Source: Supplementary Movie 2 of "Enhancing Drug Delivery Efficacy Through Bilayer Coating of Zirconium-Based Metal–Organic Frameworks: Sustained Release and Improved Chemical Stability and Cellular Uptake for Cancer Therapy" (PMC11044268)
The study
The authors make nanoparticles of NU-901, a zirconium-based metal-organic framework (MOF), coat them with a phospholipid mixture (asolectin) and then a surfactant (Pluronic F-127) to give NU-901-A-F, and test them as carriers for the drug pemetrexed in two human thoracic cancer cell models: A549 (lung cancer) and 3T (primary mesothelioma).

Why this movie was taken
Ordinary confocal resolution limited how well particle position relative to LAMP1-positive vesicles could be judged, so live cells were imaged by lattice structured illumination microscopy (Zeiss Elyra7, 63x oil objective). Cells were exposed to NU-901-A-F for 16 h and washed before imaging. Green: the MOF's own pyrene-linker fluorescence. Magenta: LAMP1-HaloTag, a lysosome marker, labelled with JF646 ligand. The caption says A549 cells; the text mentions both A549 and 3T for the two movies, so the cell type is not fully certain. Single merged panel, 125 frames. Frame interval and scale are not given, and it is not stated whether the frames are successive times or focal planes.

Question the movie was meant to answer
Where are the coated particles relative to LAMP1-marked structures in living cells?

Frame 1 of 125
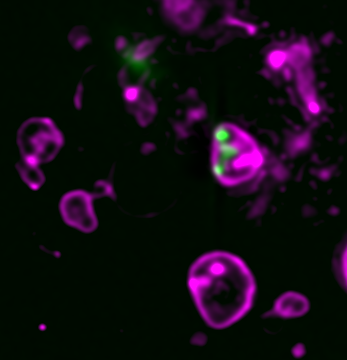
The late endosomes and lysosomes of a living human cancer cell are the system here, the compartments where endocytosed cargo usually ends up. LAMP1 is a heavily glycosylated protein spanning their limiting membrane, so the LAMP1-HaloTag signal outlines each organelle. In cells generally, these organelles acidify, fuse, bud off tubules and travel on microtubules, while hydrolases digest their contents. After 16 h of exposure and a wash, most particles still in the cell should have had time to reach this pathway; the question is whether they lie inside LAMP1 membranes, against them or outside.

At this moment one LAMP1-bounded compartment holds MOF: two compact linker-positive spots sit just inside its unbroken membrane, with a dimmer, wedge-shaped linker-positive patch between them, as expected for endocytosed particle clusters. A single plane cannot exclude material lying above or below, and linker fluorescence alone does not prove the framework is intact. A second, hazier deposit, probably out of focus, lies among smaller LAMP1 structures and cannot be assigned. Most other LAMP1 vesicles show no detectable MOF, so loading is uneven. Several contain bright LAMP1-positive inclusions, perhaps internalised membrane, and some carry thin tails that could be tubules or the visible edges of dimmer neighbouring vacuoles.

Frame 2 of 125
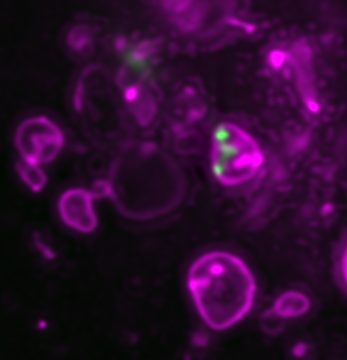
The MOF-loaded compartment holds its cargo steady. Both compact linker-positive spots, the patch between them and the LAMP1-rich inclusion keep their places relative to the enclosing membrane, as expected for material confined in one lumen, though one interval of unknown length, or a step in focus, is weak evidence. The slight fading of the linker signal comes with a change in overall contrast, so it shows neither release nor breakdown of the framework.

That contrast change also reveals LAMP1-poor membranes: a large, thin-walled vacuole touching a small vesicle at the centre, an incomplete ring above it and a little ring beside the tailed vesicle. Parts of these rims were already visible, so they probably did not form now. At least some of the thin tails follow the edges of these dim vacuoles, so they need not be recycling tubules. Their sparse LAMP1 may mark less mature endosomes or swollen lysosomes with diluted membrane protein. None contains detectable MOF. Only small LAMP1 structures shift slightly.

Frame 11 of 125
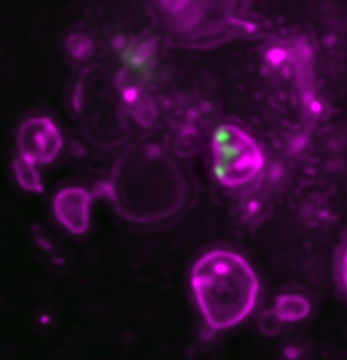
The large LAMP1 organelles stay nearly in place while small ones around them move and change shape, the usual contrast between big, crowded or tethered compartments and small, motile vesicles. Rims keep their size as the slender structure at the lower left bends, breaks up and re-forms, which favours successive times over focal planes. The loaded compartment shifts slightly, and both linker-positive clusters move with its membrane, strengthening the case for cargo held in one lumen; there is no sign of escape or transfer.

In the left-hand vesicle, the LAMP1-rich inclusion changes from a branched bridge to the wall into a more compact central body, probably internal membrane refolding or rotating. The bean-shaped lysosome draws away from the pale vacuole, its small neighbour staying against the vacuole, so they were probably touching rather than fused. A MOF-free LAMP1 punctum appears beside the loaded compartment, dims and brightens again; it probably moves through focus, and no budding or fusion is visible.

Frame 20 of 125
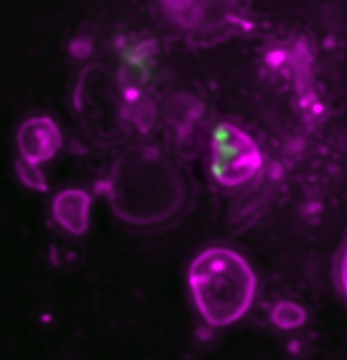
The MOF-loaded compartment keeps its cargo: both linker-positive clusters, the patch between them and the LAMP1-rich inclusion hold their arrangement as the whole organelle shifts slightly. The large MOF-free lysosome below it also shifts slightly, with its inclusions, so this may be cytoplasmic flow or drift rather than motor transport. The hazy MOF deposit remains beside folded LAMP1 membranes, still unassignable.

The smaller organelles are more dynamic. The tailed lysosome at the lower right rounds from a boxy to an oval outline early on, then turns and moves as its pale neighbour fades. They were probably only touching, although the neighbour may simply have left focus. Between the pale vacuole and the loaded compartment, bright LAMP1 spots thin out around a dim, rounded vesicle and the small ring beneath it. Both outlines could be traced while the spots were there, so the spots were probably carriers or patches on existing membranes, not pieces assembling into a vesicle. The punctum below the loaded compartment fades. In the left-hand vesicle, the inclusion becomes elongated and sits nearer the right wall, consistent with internal membrane being mobile within the lumen.

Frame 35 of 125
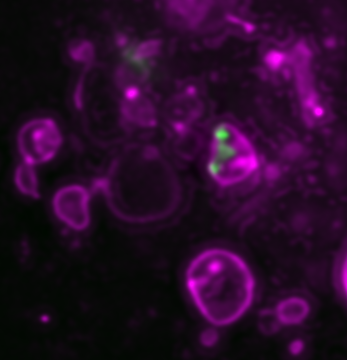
The MOF-loaded compartment pivots without losing its cargo. Its lower part swings to the left while the upper linker-positive cluster stays nearly fixed, turning the line between the two clusters by about 6 degrees; their spacing does not change measurably, and the LAMP1-rich inclusion follows. The cargo therefore turns as one rigid group with its membrane, as if the clusters were joined to each other, wedged or stuck to the lumenal face, though which of these is a guess.

Small LAMP1 vesicles turn over much faster. One punctum to the lower right of the loaded compartment brightens early and is gone by mid-interval, probably passing through focus. Two puncta farther up alternately merge and separate, so their contact is not evidence of fusion. Below the bean-shaped lysosome, a thin LAMP1-positive rod appears end-on to its tip, tilts and breaks up; it could be a tubule, but no continuous neck is resolved. The dim vesicle beside the loaded compartment regains LAMP1 spots on its rim, as expected if carriers come and go on an existing membrane.

In the left-hand vesicle, the inclusion refolds toward the left wall as the attached small vesicle straightens. The lower-right lysosome's pale neighbour is visible again, so it had probably left focus.

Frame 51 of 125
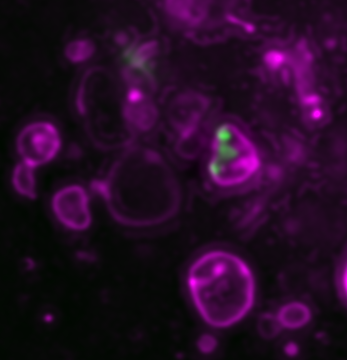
The MOF-loaded compartment keeps its cargo: both linker-positive clusters, the patch between them and the LAMP1-rich inclusion move together with the membrane. Its lower-left swing slows but is not undone, the cluster axis turning about 3 degrees further in the same direction, so this is a lasting change of pose rather than a passing jostle. Neither cluster is seen leaving, and no neighbour gains MOF.

The large MOF-free lysosome is internally mobile. Its bright LAMP1-positive globule stays joined to the wall by a short bridge while finer threads inside rearrange, suggesting that some internal membrane is tethered and some is free. Whether the bridge is a true infolding cannot be told from one plane. In the left-hand vesicle, the inclusion returns to a more central position.

The dim vesicle beside the loaded compartment loses the LAMP1 spot at its top and looks folded, while a spot persists where it meets the small ring below, so its outline is pliable or crossing the plane. The incomplete LAMP1-poor ring becomes traceable over its top again, more likely through focus than membrane closure. Streaks below the loaded compartment sharpen, but could be tubules or reconstruction pattern.

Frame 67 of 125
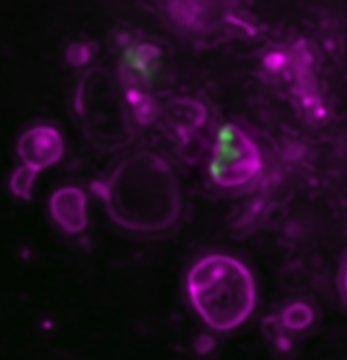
The MOF-loaded compartment still confines its cargo. Both linker-positive clusters and the patch between them keep their order along the membrane as the organelle shifts slightly, and no neighbour acquires MOF. The LAMP1-rich inclusion narrows to a band reaching the right wall, so internal membrane can rearrange while the cargo stays put.

Beside the hazy MOF deposit, folded LAMP1 membrane resolves into a curved rim around a darker lumen. The deposit overlaps its left edge, making association with this vesicle more plausible, but one plane cannot separate inside from against.

The dim vesicle next to the loaded compartment passes from folded and spotted to a clearer oval rim, again more likely by tilting or changing focus than by assembly. In the large MOF-free lysosome, the tethered globule persists while finer threads refold. Contacts remain loose: the lower-right lysosome draws slightly from its pale neighbour as a punctum approaches, and the two upper-right puncta spread apart, all without visible fusion.

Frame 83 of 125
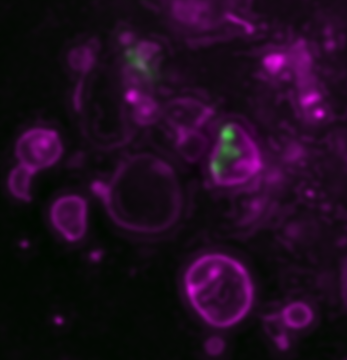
The bean-shaped lysosome is pulled or pushed into an asymmetric shape, showing how pliable its membrane is. It slides about a quarter of its width away from the pale vacuole's small neighbour, and early in the interval its lower end draws into a LAMP1-bright point. The point stays for several frames and then blunts as a separate punctum becomes visible just below and moves off, leaving a bright patch on the rim. A faint punctum lay near that end beforehand, so transient contact, motor pulling or budding are all possible; no connecting neck is seen, and the punctum may simply have changed focus.

The MOF-loaded compartment still keeps its cargo. Its lower linker-positive cluster becomes fainter relative to the upper one as the cluster axis pivots a few degrees further, more likely tilt or defocus than release, since the spacing is unchanged and no linker signal appears in neighbours.

On the dim vesicle beside it, a LAMP1 spot appears at the upper rim, stays for several frames, then slides along the rim to meet a streak already on the right, as a small carrier would. The rim beside the hazy deposit blurs again, leaving that association unresolved.

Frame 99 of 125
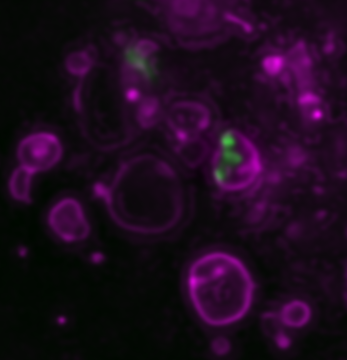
The MOF-loaded compartment moves toward the large MOF-free lysosome, by about an eighth of its length, and carries its cargo with it. The large lysosome stays put, so this is not drift of the whole field; transport, pushing by neighbours and cell-shape change are all possible. The three linker-positive bodies keep their order, and the spacing of the two end clusters is unchanged. The middle wedge keeps much the same share of the signal, while the lower cluster recovers partly relative to the upper, which fits tilt or defocus rather than release. No neighbour gains MOF.

The large MOF-free lysosome rounds at its lower end and its bridge pivots with the wall, so the globule remains tethered while the finer threads fold more compactly. In the left-hand vesicle, the inclusion again gathers centrally.

The bean-shaped lysosome, already blunted, narrows at its upper end and broadens below, where a darker pocket stands out beside the bright rim patch. The nearby punctum dims and recovers but stays separate, so neither fusion nor completed budding is supported. The dim vesicle beside the loaded compartment relaxes from angular to oval, with a LAMP1 spot persisting where it meets the small ring, possibly a contact site.

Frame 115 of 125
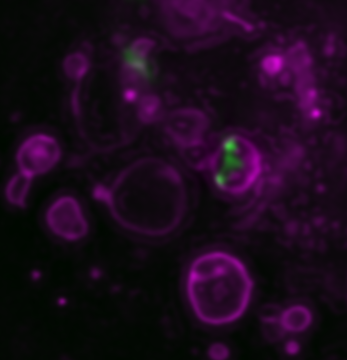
The MOF-loaded compartment changes shape and gains a contact. Its pointed upper end draws in and the outline goes from pear-shaped to nearly round, with little change in area, as the organelle settles further toward the large lysosome. At the same time LAMP1 signal fills the gap between its left wall and the small ring vesicle next to it, and this contact then persists. Tethering or early docking would look like this; no opening between the lumens is seen. The LAMP1-rich wedge spreads into a broad band along the right wall, while a curved LAMP1 thread near the lower cluster gathers into a compact body below the cargo. Internal membrane is therefore being redistributed, or the organelle is rolling through the plane. Both end clusters and the middle wedge keep their order and spacing, and no neighbour gains MOF.

Small LAMP1 vesicles at the lower left move independently late in the interval: one travels down, briefly stretched, while the lowest moves up. Drift shared with the steady large lysosome cannot explain this, so microtubule motors are likely, though no tracks are labelled.

The dim vesicle flattens and its junction spot becomes diffuse. The bean-shaped lysosome keeps its darker pocket.

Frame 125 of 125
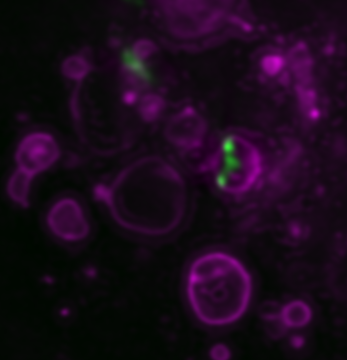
The small LAMP1 vesicles at the lower left keep moving independently. One jumps up and returns, another drifts toward it and dims, and the lowest drops late, reversing its earlier upward move. Such back-and-forth motion fits the opposing kinesin and dynein transport known for lysosomes (PMC9452499), still unproven without labelled tracks.

Threads inside the large MOF-free lysosome repeatedly resolve into a small ring and blur, so they may be a membrane loop or intralumenal vesicle turning through focus. Two dim bodies to the lower right of the loaded compartment converge into one bright spot with a fainter companion, which does not establish fusion. The dim vesicle regains a LAMP1 spot, now at its top.

The loaded compartment retains its cargo to the end, inside a rim that is thinner on the cargo side but unbroken, and its contact with the small ring vesicle persists without linker signal passing across. The second deposit, an oblique rod, lies along and beyond a small LAMP1 ring, making confinement inside that vesicle less likely. A third, faint linker signal strengthens at the upper edge of the field, cut off and unassignable. The movie therefore supports lysosomal retention for one cargo group, with no visible escape.

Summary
Endocytosed particles generally travel through endosomes to lysosomes, where LAMP1 marks the limiting membrane and hydrolases attack cargo. In this cell, one LAMP1-bounded compartment holds two compact linker-positive clusters and a dimmer wedge between them from frame 1 to 125. Loading is uneven, as its large neighbours show no detectable MOF. The compartment pivots slowly by about 15 degrees up to frame 86 and then partly back, and moves toward the large lysosome by about a quarter of its length (frames 83–115), while the spacing of its clusters stays constant, so the cargo behaves as one rigid group. Between frames 99 and 111 it rounds up, its LAMP1-rich inclusion spreads along the far wall, and it gains a LAMP1-positive contact with a small neighbouring vesicle that lasts to the end.

The largest lysosome stays nearly in place while its internal membranes rearrange. The bean-shaped lysosome is drawn to a point at frames 71–75 and is blunt again by 83. Small vesicles move independently throughout, most clearly late (frames 111–125), probably by motors. No fusion, completed budding or particle escape is established. Real times are unknown; independent, reversing movements favour a time series over focal planes. LAMP1 signal dims steadily, probably from bleaching.

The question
The movie answers this partly. One cargo group lies inside the outline of a LAMP1-positive compartment, close to one side, and moves and turns with it; frames 1, 20, 51, 99 and 125 show this. Viewed in the LAMP1 channel alone, the rim runs unbroken outside the clusters in every frame examined, though it is dimmer there than on the far wall, where the inclusion adds signal. That supports particles inside a late endosome or lysosome; one plane still cannot exclude material above or below the lumen. The second deposit, which carries roughly a third of the linker signal in the plane, overlaps folded LAMP1 membranes early (frames 1 and 20) and lies along and beyond a small ring at the end (frames 99 and 125), so it stays unassigned. A third, faint signal at the upper edge of the field (frames 99–125) is cut off. These few groups cannot give a fraction, and linker fluorescence does not report drug or framework integrity.

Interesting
First, LAMP1-rich material inside MOF-free lysosomes includes a globule bridged to the wall (frames 1–125) and threads resolving into a small ring (frames 59 and 125). It could be infolded or internalised membrane, as in microautophagy; elsewhere, tagged LAMP1 enters intralumenal vesicles that move within stressed lysosomes (PMC11151102). I am confident it rearranges, but not how it formed. Volume imaging with a membrane dye, correlative electron tomography and ESCRT or PIKfyve inhibition would test this.

Second, large LAMP1-poor vacuoles without detectable MOF persist beside LAMP1-rich lysosomes (frames 2–125). They could be less mature endosomes, macropinosomes or swollen lysosomes. Their presence is clear; their identity and any link to treatment are guesses. EEA1, Rab7 and pH probes in treated and untreated cells would help.

Third, the loaded compartment rounds, redistributes its internal LAMP1 membrane and gains a lasting contact with a small vesicle within the same dozen frames (99–111). Relaxed membrane tension, tethering before fusion, or the organelle simply rolling through the plane would each explain this. The change is clear; its cause is not. Fast focal stacks, a tethering marker such as the HOPS complex and a lumenal dye to detect content mixing would separate these.

